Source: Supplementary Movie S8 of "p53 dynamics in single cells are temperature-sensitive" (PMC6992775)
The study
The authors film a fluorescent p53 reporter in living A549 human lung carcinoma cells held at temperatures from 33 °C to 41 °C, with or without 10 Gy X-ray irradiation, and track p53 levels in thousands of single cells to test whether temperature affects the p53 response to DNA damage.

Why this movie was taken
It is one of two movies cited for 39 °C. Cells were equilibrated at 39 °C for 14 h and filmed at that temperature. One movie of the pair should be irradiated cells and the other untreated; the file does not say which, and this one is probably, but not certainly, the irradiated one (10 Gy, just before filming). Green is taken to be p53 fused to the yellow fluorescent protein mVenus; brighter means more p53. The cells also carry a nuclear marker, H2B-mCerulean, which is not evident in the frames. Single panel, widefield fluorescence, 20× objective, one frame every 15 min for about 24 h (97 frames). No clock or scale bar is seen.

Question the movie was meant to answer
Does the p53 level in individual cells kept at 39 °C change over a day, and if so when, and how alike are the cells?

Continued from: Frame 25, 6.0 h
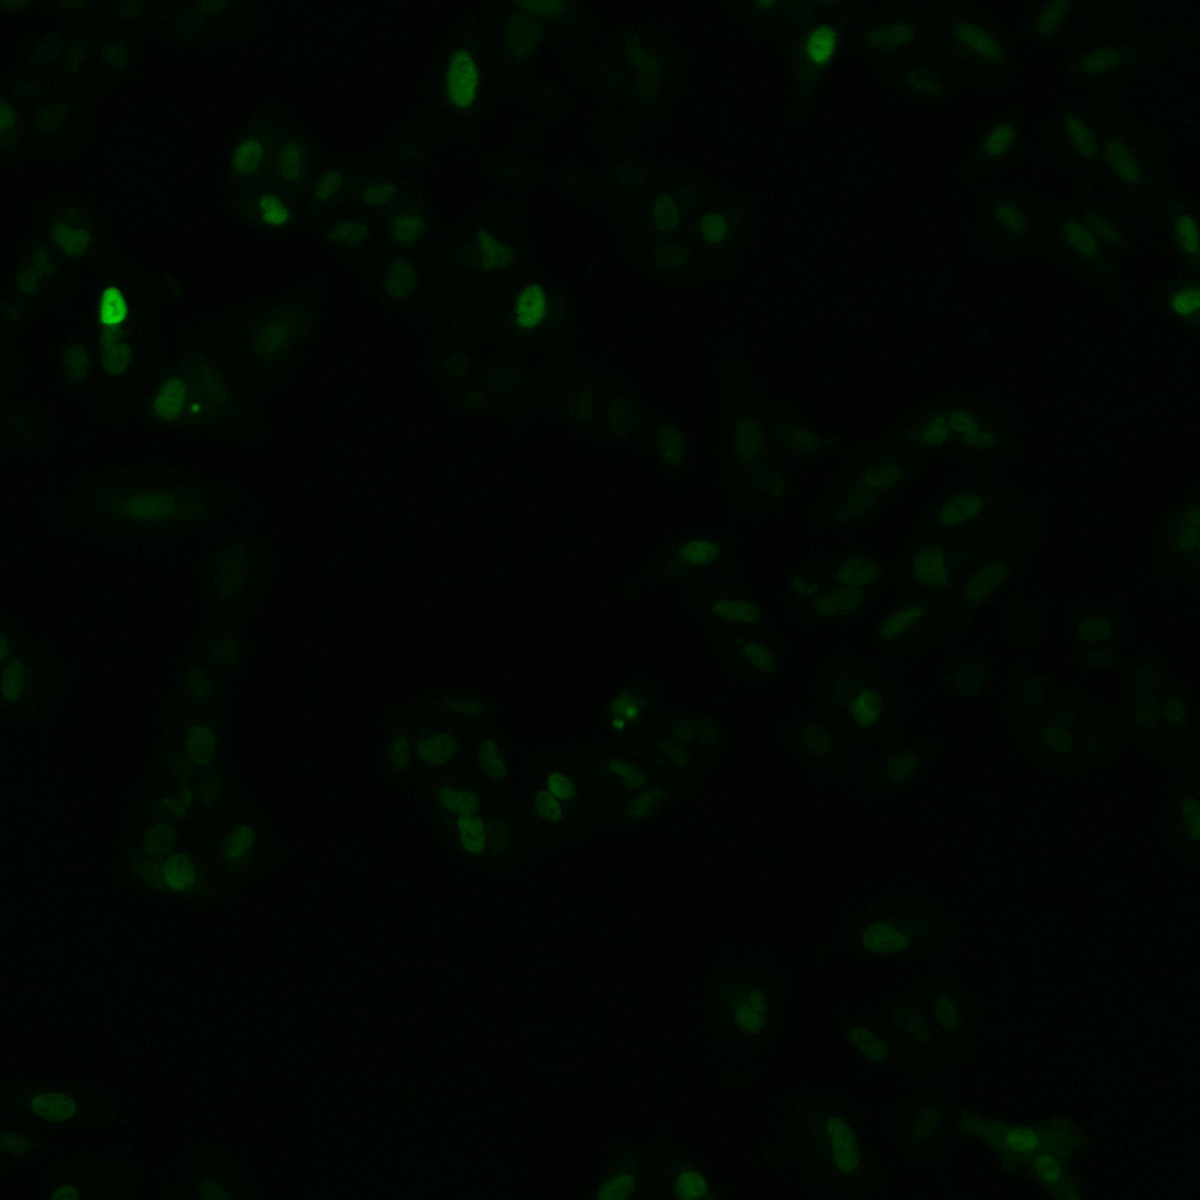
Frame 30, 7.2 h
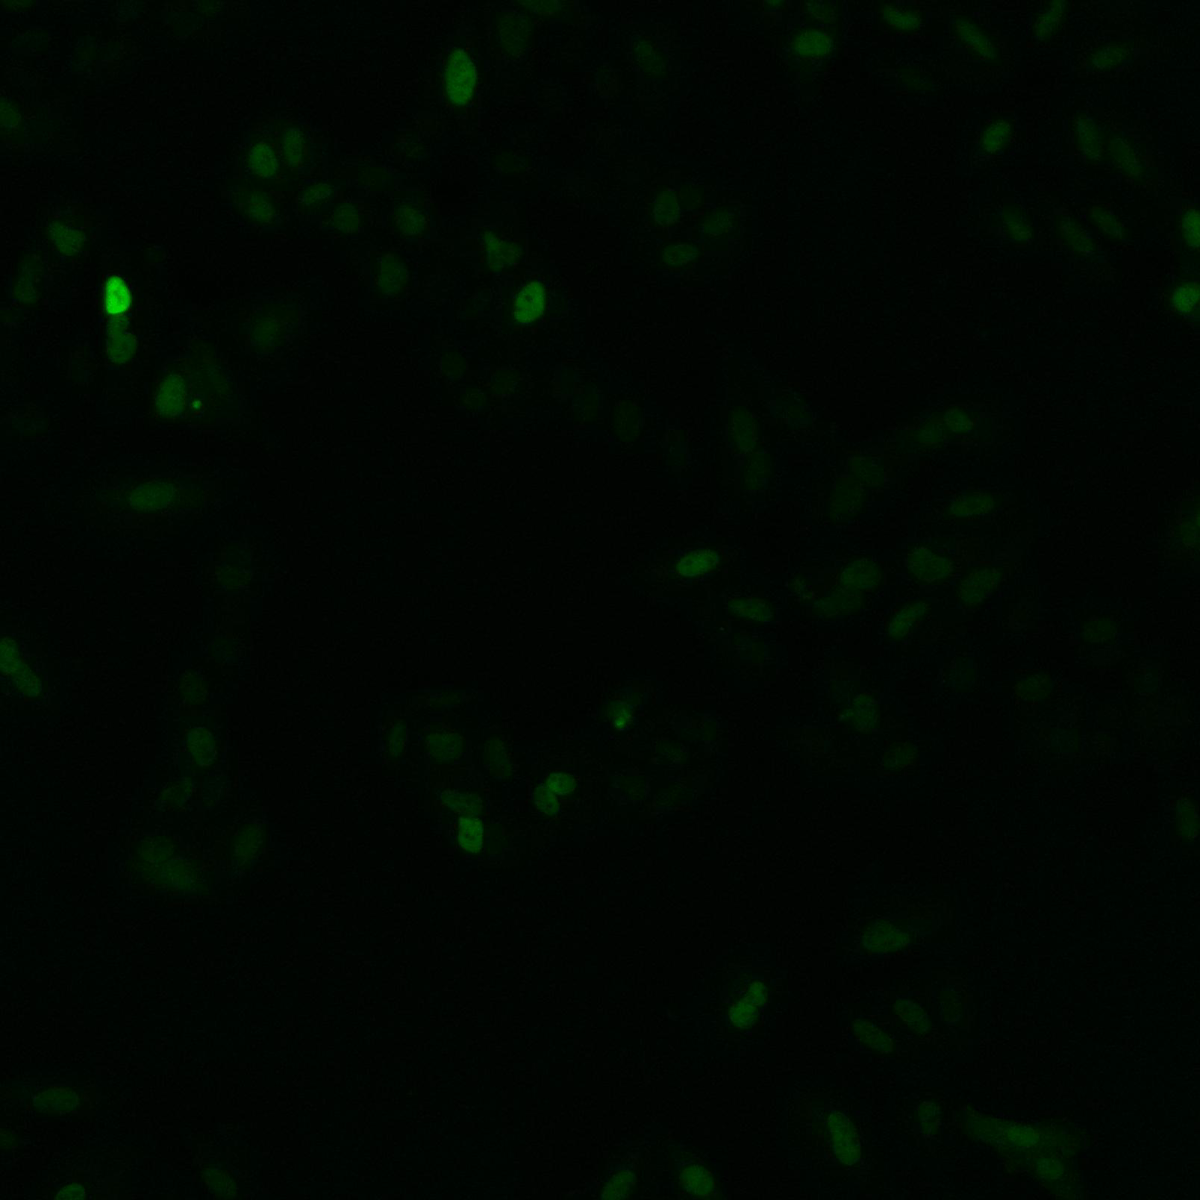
The second p53 pulse reaches its crest. The typical nucleus stops gaining and holds its level from 6.0 to 7.2 h, at about four-fifths of the first crest, with roughly as many cells losing p53 as gaining it. The crest is lower and broader than the first and cells reach it at different times, probably because their feedback loops are slipping out of step; in another cell line, a second pulse after DNA breaks was also smaller and less synchronous (PMC11965341).

Several compact bright nuclei lose signal quickly. One near the top fades and widens sideways within about half an hour, and another in a small cluster dims more gradually. Restored MDM2-driven destruction could clear p53 this fast, but a nucleus flattening or tilting would also look dimmer without losing protein.

In contrast, a cell at the edge of the large island brightens, as does a touching pair below it. The elongated cell below the brightest pair starts to rise again from its low near 6.25 h.

The brightest cell now holds about twice the p53 it began with.

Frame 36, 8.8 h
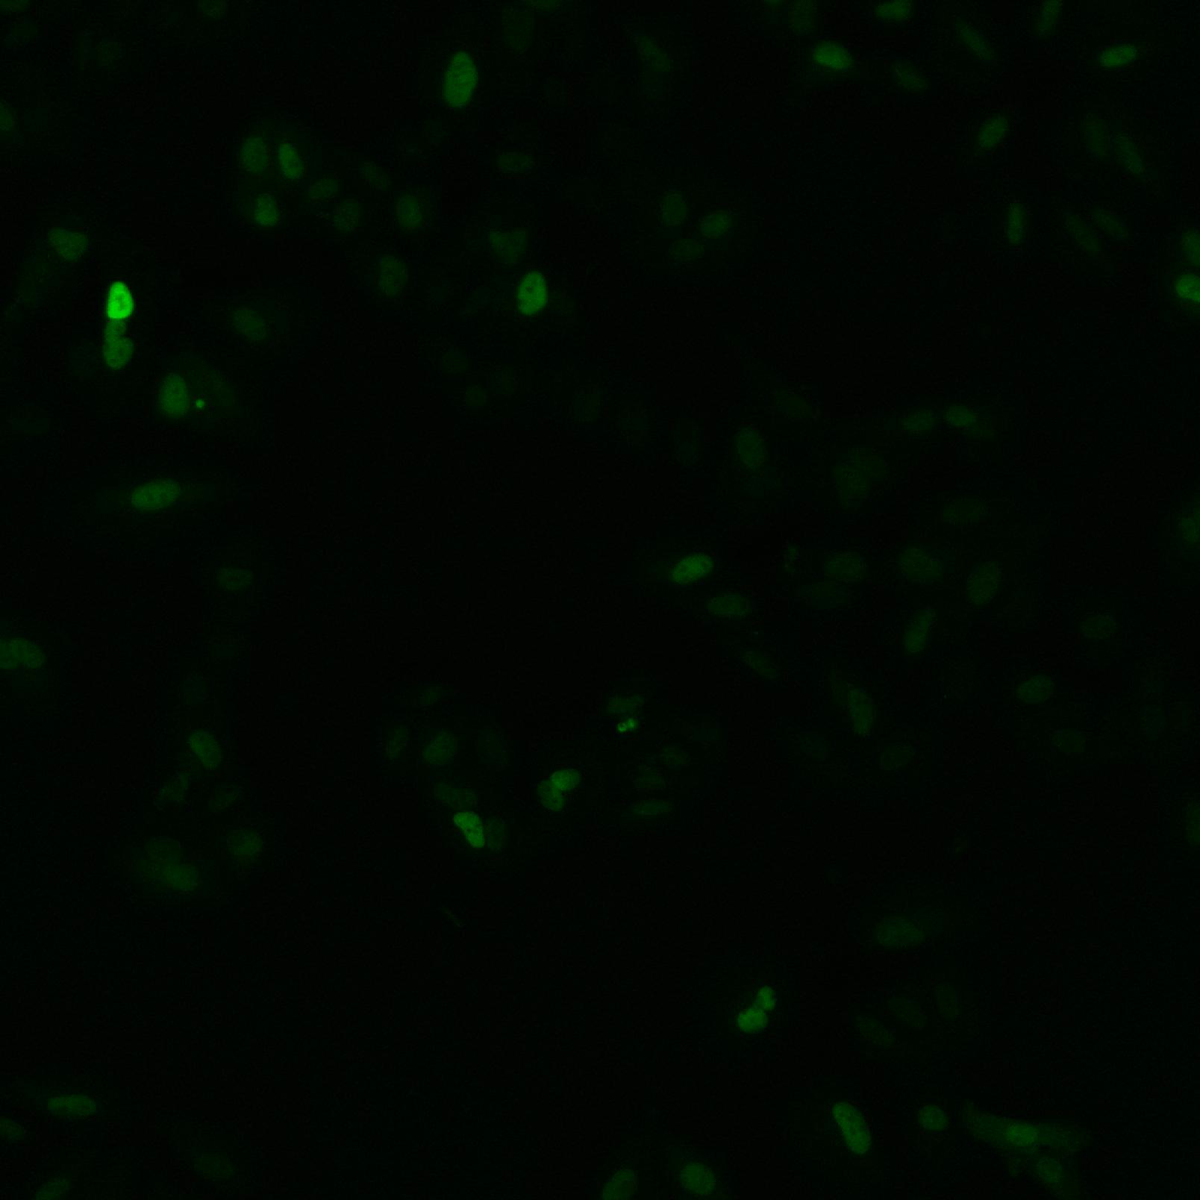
The second p53 pulse lingers as a plateau: the typical nucleus neither gains nor loses between 7.2 and 8.8 h, because about a third of the cells rise while another third fall. Feedback loops that rose together at first are drifting apart, perhaps because cells carry different break numbers or MDM2 levels.

In the small group above the brightest pair, one of two adjacent nuclei looks brighter as the other dims, although a difference in nuclear height could mimic that. The elongated cell below the brightest pair completes a third rise, peaking at about 8.5 h after earlier peaks near 1.2 and 4.8 h. Pulses about 3.6 h apart, with the total light around the nucleus rising each time, fit a p53 oscillator better than repeated refocusing.

The brightest cell levels off at a little over twice its starting p53, and the cell touching it climbs by nearly half.

In the lower central island, the remains of the dying cell persist as two compact spots, which fits fragmentation better than a normal division. No clear division appears, compatible with p21 arrest.

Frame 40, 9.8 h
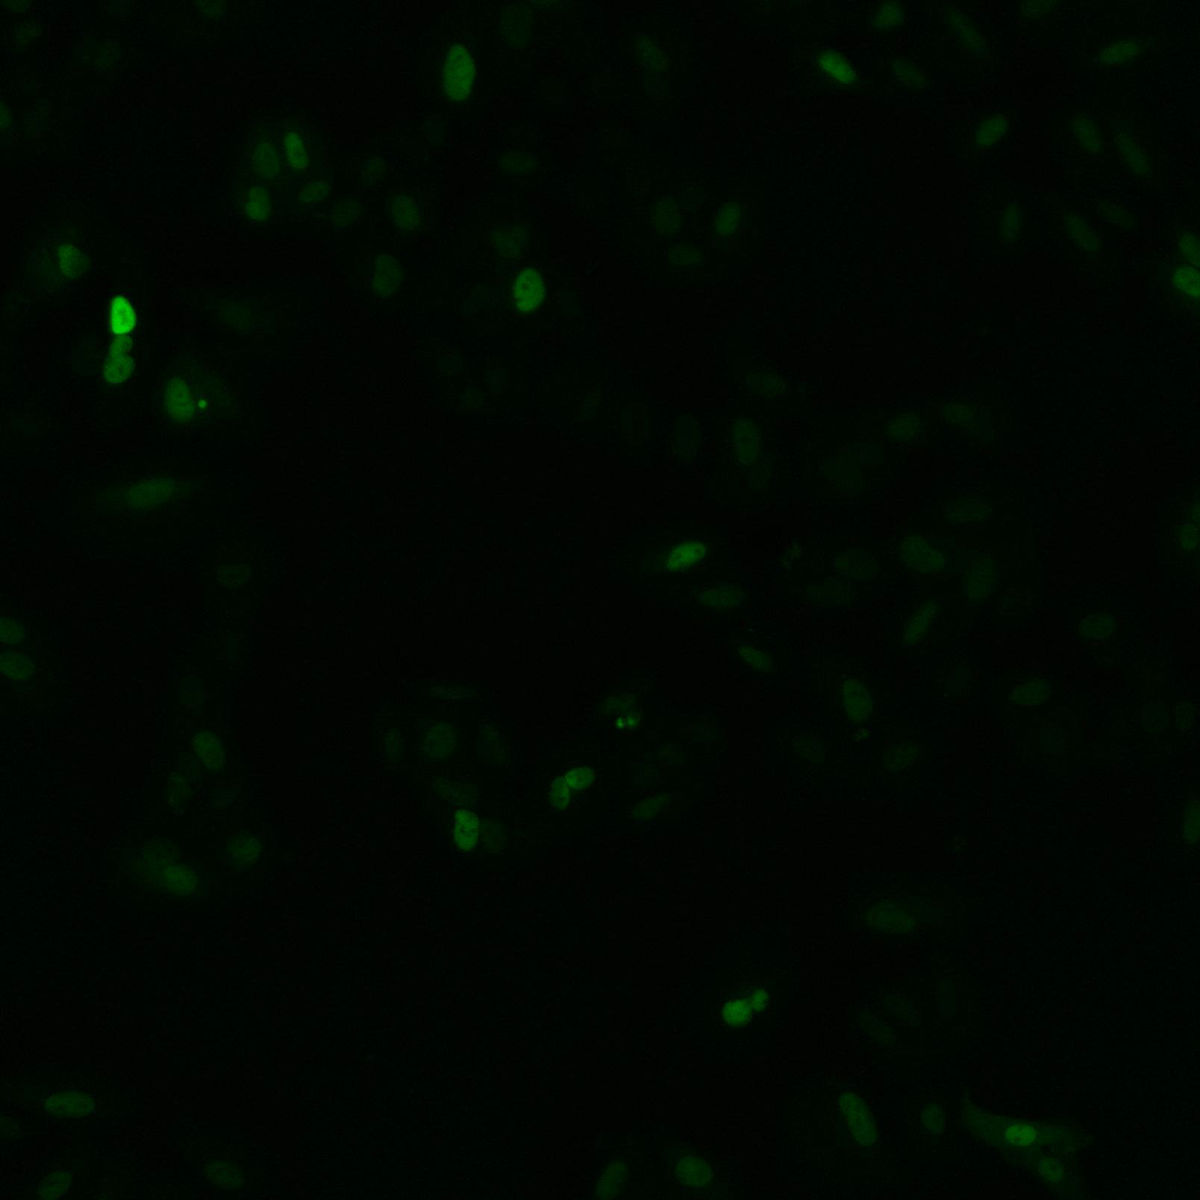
The second p53 pulse now wanes slowly and unevenly. The typical nucleus loses only a few per cent between 8.8 and 9.8 h, with a quarter of cells clearly falling and a fifth rising, so MDM2-driven destruction is only slightly ahead of p53 synthesis and no synchronous collapse like that at 2.5–4.5 h occurs.

The clearest loss is in two neighbouring cells. The elongated cell below the brightest pair gives up about a third of its nuclear p53 from about 8.5–9.0 h, ending its third pulse, and a cell above it fades to a diffuse haze. The nucleus between them stays distinct, and the wide-area light around each of the two falling nuclei drops as well, so renewed clearance is more likely than defocus.

That stable nucleus has a compact bright body beside it, possibly a micronucleus from mis-segregated or broken DNA, or a protein aggregate; without a DNA signal these cannot be separated. The brightest cell keeps most of its p53, while the neighbour touching it has a strongly lobed nucleus, perhaps from abnormal division.

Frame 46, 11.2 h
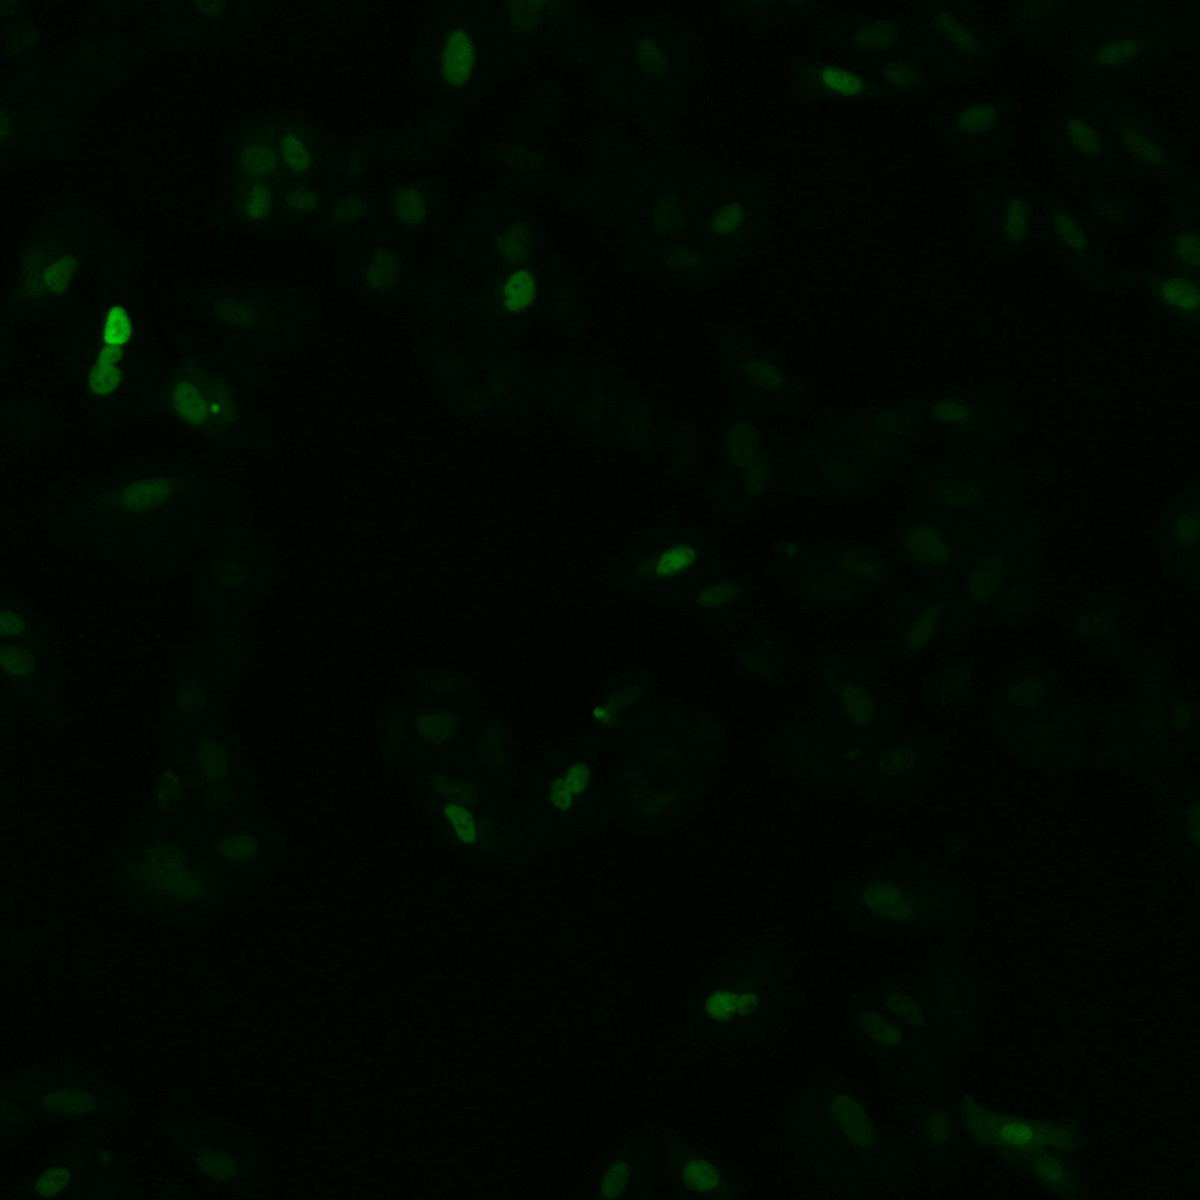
Most cells slowly lose p53 after the second pulse: the typical nucleus falls by about 7% between 9.8 and 11.2 h, with losses about twice as common as gains. Nuclei in the large island and the lower-left group fade further, and one that was distinct at the large island's edge becomes hard to see. MDM2 probably slightly outpaces p53 synthesis. Other nuclei hold their level, so general bleaching is unlikely, though local defocus may add to the loss.

The brightest cell now dims by about a tenth and shows darker, nucleolus-like patches. Its clearance may be slow rather than absent, although flattening could look the same. The cell touching it goes the other way and keeps gaining p53. The elongated cell below the pair regains a more compact nucleus and starts to brighten again after its low near 10.2 h.

The compact body beside the nearby nucleus travels with it, supporting a place inside the same cell, as either micronucleus or aggregate. In the lower central island, only one of the dying cell's two bright bodies remains distinct; the other may have been overlapped or moved out of focus.

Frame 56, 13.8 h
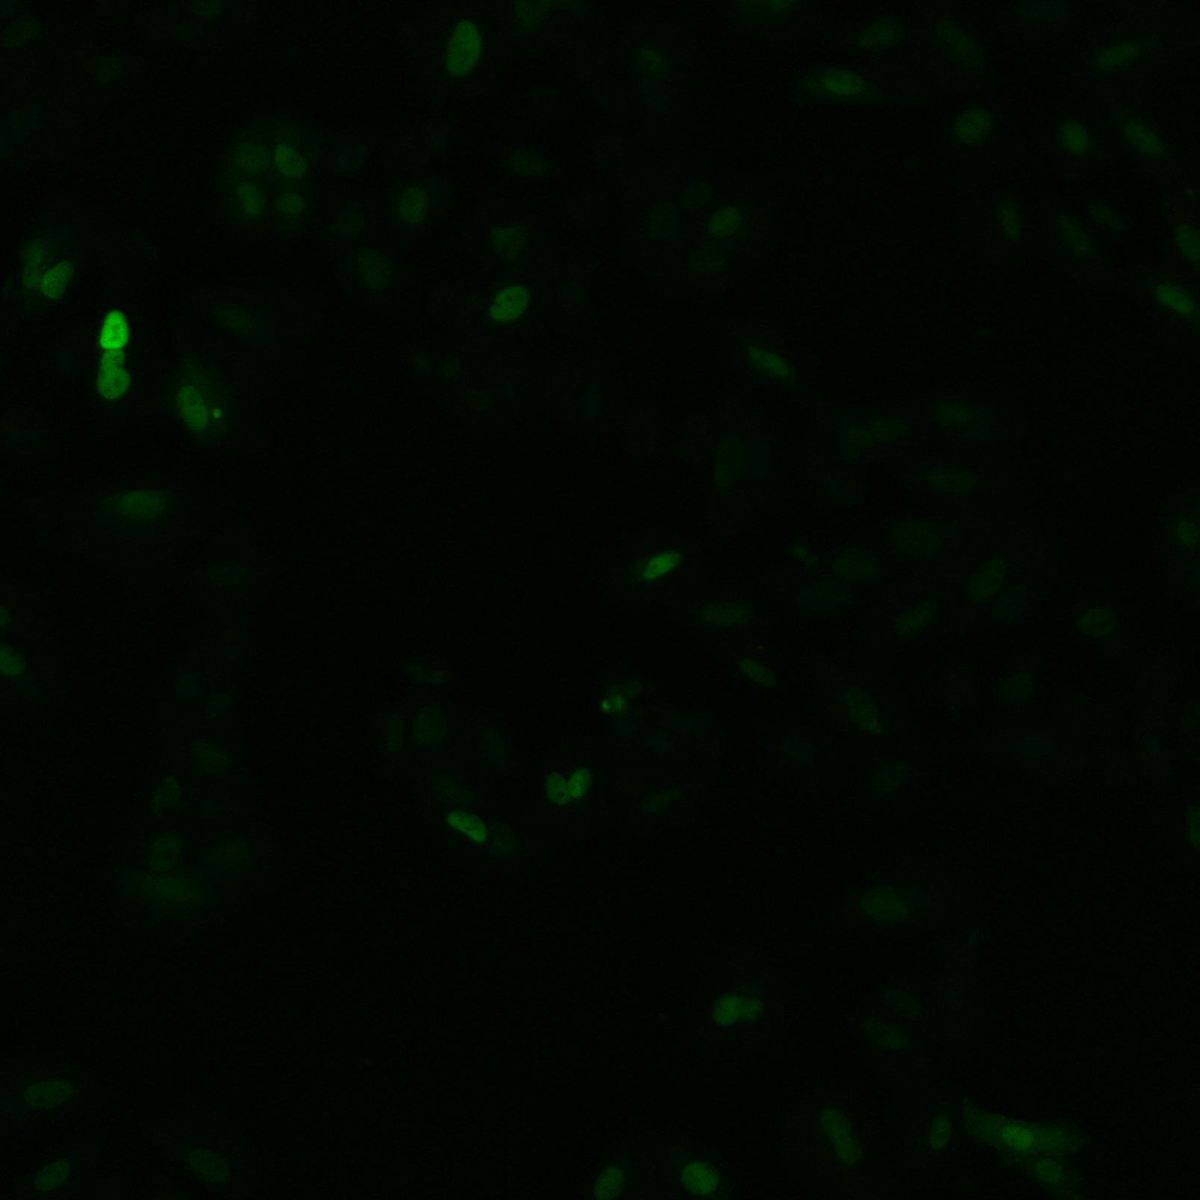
Most cells continue to lose p53 slowly: the typical nucleus falls by about a tenth between 11.2 and 13.8 h, with no sign of a third shared pulse. The isolated bright nucleus beyond the four-cell cluster dims by over a quarter, and the touching pair below the large island dims too. This slow loss suggests p53 destruction is modestly ahead of synthesis, perhaps because damage signalling is waning as breaks are repaired; flattening or defocus could add to it.

The elongated cell below the brightest pair completes a fourth pulse, rising by about half to a peak near 12.2 h and then falling back by 13.8 h, about 3.7 h after its third. Its loop still cycles while the population average merely declines, so averaging over unsynchronised cells may hide further pulses.

A nucleus beside the cell above the brightest pair emerges from haze by about 12.5 h, through renewed p53 or refocusing. The brightest cell keeps most of its p53, so its clearance remains weak.

In the lower central island, the dying cell again shows two bright bodies, so its remains are not yet cleared.

